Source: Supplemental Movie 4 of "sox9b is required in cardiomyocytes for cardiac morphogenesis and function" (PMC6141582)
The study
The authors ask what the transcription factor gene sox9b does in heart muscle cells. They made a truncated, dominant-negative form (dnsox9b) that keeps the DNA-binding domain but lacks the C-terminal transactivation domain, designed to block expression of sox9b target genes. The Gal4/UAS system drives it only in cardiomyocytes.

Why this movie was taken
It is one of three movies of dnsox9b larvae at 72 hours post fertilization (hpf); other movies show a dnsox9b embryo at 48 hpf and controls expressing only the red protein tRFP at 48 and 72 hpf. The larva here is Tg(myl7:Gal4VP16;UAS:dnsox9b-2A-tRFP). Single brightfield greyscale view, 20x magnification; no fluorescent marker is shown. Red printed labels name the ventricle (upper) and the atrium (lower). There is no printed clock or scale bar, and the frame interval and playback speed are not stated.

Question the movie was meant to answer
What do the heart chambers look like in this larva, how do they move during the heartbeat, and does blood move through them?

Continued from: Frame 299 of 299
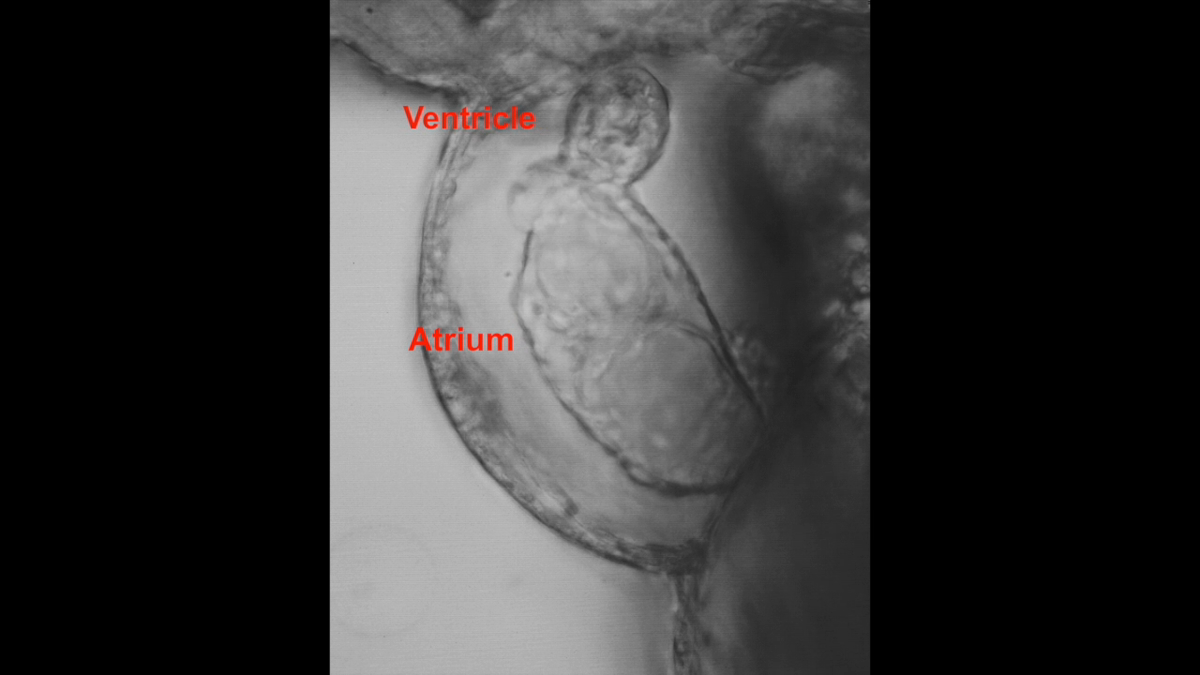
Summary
This larva's atrium keeps an ordered beat, but the ventricle does not always answer it, and little or no blood visibly moves. Contraction starts at the atrium's venous end (frame 17), travels up as a ring (frame 26) and squeezes the canal half (frames 34, 98, 194). Ten such squeezes occur, 29 to 35 frames apart, so atrial pacemaking is fairly steady, although real heart rate is unknown.

Usually the ventricle narrows about a third of a cycle after the squeeze and widens with the next one. Twice it stays relaxed instead: after the squeeze at frame 2 (until about frame 43) and after the one at frame 225 (until about frame 256). The delay is longest just before the second miss, and the next contraction comes early, with the atrial squeeze. This fits intermittent atrioventricular block, with recovery of conduction or an escape beat afterwards; mechanical motion alone cannot prove which.

The canal half of the atrium refills before the ventricle shortens, and refills equally when the ventricle does not contract. Fluid from the venous side is therefore enough to explain it, and backflow from the ventricle is not shown. The stretched chambers and edema persist throughout, so the movie cannot show which defect came first.

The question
Chamber shape is clear: a small, compact ventricle sits almost end to end with a long, thin-walled atrium inside an edematous sac (frame 1). The atrial muscle wall is broken beside the canal, where a thin pouch bulges out; the authors report a hole in this atrium.

Motion is also clear: the atrium contracts in a strong, sequential wave (frames 17, 26, 34), while the ventricle narrows by only about 15% in width and misses two beats.

Blood movement is less certain. No blood cells can be followed through either chamber, and the round cells beside the yolk stay outside the atrium. In the paper's 72 hpf control (Supplemental Movie 2), the chambers fill a slim pericardial space, beat regularly and carry a constantly changing stream of cells. Here the lumens are clear and nearly unchanging at rest, though clear fluid could still move unseen. One control and one larva per movie cannot alone assign each defect to dnsox9b.

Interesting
1. The ventricle skips beats while the atrium does not (frames 9 to 43, 230 to 256). Confidence in the missed contractions is high; a conduction fault in the canal is likely but unproven, and stretch, edema or anaesthetic could contribute. Voltage or calcium imaging of both chambers would show where the impulse stops, and would identify the early beat near frame 258.

2. The pouch beside the canal projects furthest when the surrounding muscle is squeezed (frames 34, 194, 230) and least at rest (frames 26, 188). It behaves like a passive patch over a gap in the muscle that wastes part of the stroke. Myocardial and endocardial reporters, imaged in 3D, would show which layer covers the gap.

3. Two rounded inner outlines meet mid-atrium at rest (frames 17, 299), beside clustered cells and strands. They are probably endocardium pinched together and set off from the muscle, as the authors describe, and a sibling larva (Supplemental Movie 5) shows the same. This narrow waist may hinder flow. An endocardial reporter with hyaluronan labelling would test whether retained cardiac jelly fills the gap.

